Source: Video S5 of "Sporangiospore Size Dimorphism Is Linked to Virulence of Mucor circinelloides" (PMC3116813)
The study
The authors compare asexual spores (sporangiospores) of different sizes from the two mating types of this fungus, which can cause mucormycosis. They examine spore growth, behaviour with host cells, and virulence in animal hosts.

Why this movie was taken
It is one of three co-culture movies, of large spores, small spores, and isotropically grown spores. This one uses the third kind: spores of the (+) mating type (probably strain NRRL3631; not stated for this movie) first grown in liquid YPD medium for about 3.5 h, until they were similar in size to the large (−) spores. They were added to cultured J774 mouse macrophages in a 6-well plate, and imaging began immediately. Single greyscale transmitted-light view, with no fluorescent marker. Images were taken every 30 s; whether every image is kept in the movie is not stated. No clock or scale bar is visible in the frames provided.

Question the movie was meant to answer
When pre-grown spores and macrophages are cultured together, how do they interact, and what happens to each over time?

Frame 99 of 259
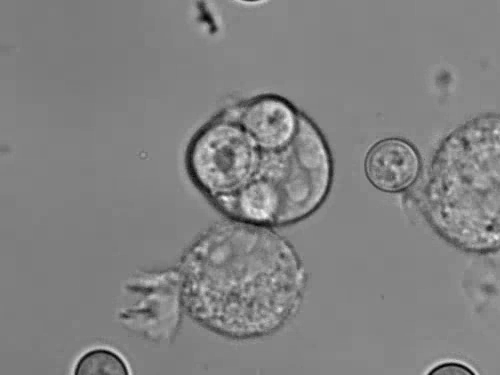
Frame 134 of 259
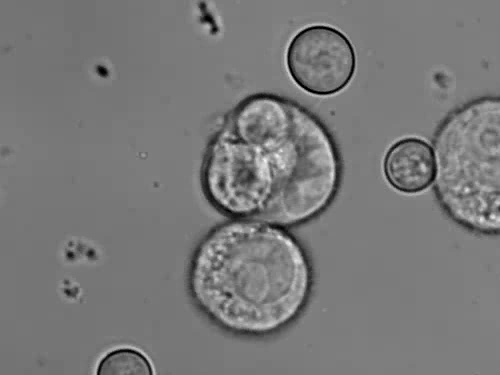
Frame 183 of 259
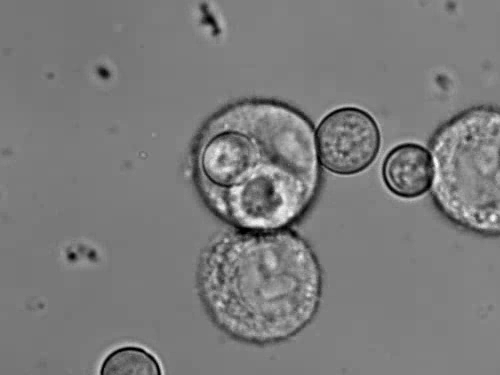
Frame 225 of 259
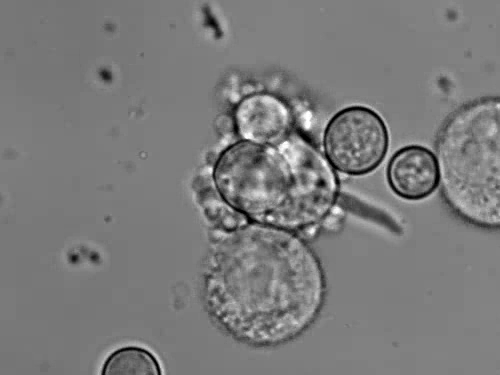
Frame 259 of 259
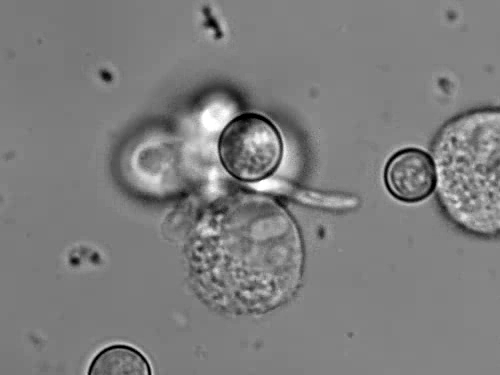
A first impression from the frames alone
The only germ tube in view comes from the macrophage complex; the spores outside stay round. Seen: from about frame 207 a rod grows out of the loaded macrophage. The three spores outside the cells that can be followed late (large external, bound, lower-edge) show no tube to frame 259, and their outlines look almost unchanged in width from about frame 104 to 251. Known: Mucor germination depends on nutrients, pH and CO2, and spores vary in timing. Inference: the notes conclude only that uptake did not stop germination. The contrast also allows the stronger idea that the phagosome, or the dying cell, supplied a cue or nutrients missing from the medium. One event with a hidden parent could easily be chance.

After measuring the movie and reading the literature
Only a swallowed fungal spore sprouted on camera
In this one field the only sprout came from a macrophage holding three fungal spores while the outside spores that could be followed stayed round, but one event among six spores cannot show that being swallowed helps spores sprout.

The control this idea needs, free pre-grown spores in macrophage medium or size-matched spores inside and outside, is in none of the five movies. So the cause is untested.

What is seen is real. A tube emerges from the right edge of a macrophage holding three spores, its tip outside by frames 207-208 and about 120 px long by 250. Two outside spores followed whole to the end stay round, near 62 and 49 px, within 2-3 px of focus scatter. A third, at the lower edge, is mostly cut off late and says little.

What it means is weak. The count is one tube from three swallowed spores against none from three outside; one random event would fall inside half the time. The swallowed spores stalled too: the second stays near 53-55 px from frame 106 and the largest moves only from about 71 to 72-74 px. Neighbouring macrophages round up in the same period (by eye), so a field-wide limit is possible.

The tube probably belongs to the largest swallowed spore, towards which its walls run at frames 253-257, but the joint is never in focus. It is tempting to say size decided the matter. I tested that and the results are mixed. In the large-spore movie a larger swallowed spore (82-88 px) stays without a tube while one of 78-80 px germinates. In YPD, three of three clearly single spores of about 34 px show no tube at frame 505 although neighbours in clusters, measured smaller, have them; cluster sizes are probably underestimated. What these movies do show is that timing varies widely within one field, and contact between spores may matter.

Across the other co-cultures the pattern repeats in one of two: the large-spore movie has one tube, again from inside, but its only followed outside spore is small (32-34 px) and not comparable; the small-spore movie shows none in the frames viewed.

The source paper pictures this event in Figure 3 and concludes only that macrophages do not block it. A later quantitative study of the same species, with another strain and macrophage, found the reverse of the proposed effect: 89% germinated outside against 2.3% late-swallowed and 0% early-swallowed.

Verdict: the observation is confirmed in this field. A germination cue from the phagosome or dying cell is not supported (about 4-6%). Ordinary variation in timing is the best reading (about 70%, inference), with size a possible but unproven factor.

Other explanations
1) Phagosome or dying cell promotes germination, about 6%. FOR: the only tube in S3 and in S5 is from an internalised spore. AGAINST: at least three other internalised spores in S3 and two in S5 show none; none seen in S4; a quantitative study found strong inhibition inside (PMC10849972). The tip precedes or coincides with heavy blebbing, against release at death as the trigger.
2) Field-wide limit (medium, CO2, light) holds most spores back and one committed spore escapes, about 15% as leading cause; can coexist with variation. FOR: macrophages stop ruffling and round up around f104-126 (by eye) and spores plateau inside and outside. AGAINST: untested.
3) Contact or crowding between spores favours germination, about 5%. FOR: in S2 touching spores lead; the three swallowed spores are packed together. AGAINST: the large external and bound spores also touch or nearly touch late without tubes; tubes of single spores pointing out of focus could be missed.
4) Tube from an outside or unseen spore, about 4%. AGAINST: the large external spore moves independently of the tube base and the tip first lies at the cell edge. Not fully excluded above or below focus.
5) Artefact (focus, splice), <2%: steady growth over 40 distinct frames.

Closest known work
Nearest: PMC10849972 (opened): M. circinelloides CBS 277.49 with peritoneal macrophages, 8 h live imaging; 89% of non-internalised spores germinated against 0% early and 2.3% late internalised (pre-swollen). Same comparison, opposite direction, 50 individual spores per group for swelling; differs in strain, macrophage and absence of YPD pre-growth.
PMC3116813 (source, opened): same event, no inside/outside count for IS.
PMC6428757 (opened): R7B germinates inside J774A.1 by 5 h, NRRL3631 still isotropic; no claim in the passages read that uptake speeds germination.
PMC3764228 (opened): larger cnaA-mutant spores germinate inside J774 at 3.5 h, wild type at 6 h; supports size.
PMC7344864 (review, opened): Mucor germinates in and kills macrophages.
PMC3953444 (not opened, abstract): Candida albicans turns to hyphae after phagocytosis.
Left as new: only the uncounted remark that outside spores in this one field stayed round.

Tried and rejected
My first reading, that the largest spore germinates first, was tested in S3 and S2 and came out against or mixed, so it is narrowed to a possible covariate. Circle fits of swallowed spores failed at several frames and were dropped after viewing overlays; in S3 the outside-spore fits at f160 and f200 failed, and the bottom spore is cut off at f140. Automatic detection over S5 and S4 missed many spores and lost identities, so no growth rates are claimed. The tube base was sought at each candidate spore; it points to the largest but stays out of focus. Macrophage rounding was judged by eye, not measured. Searches found no claim of uptake-accelerated Mucor germination.

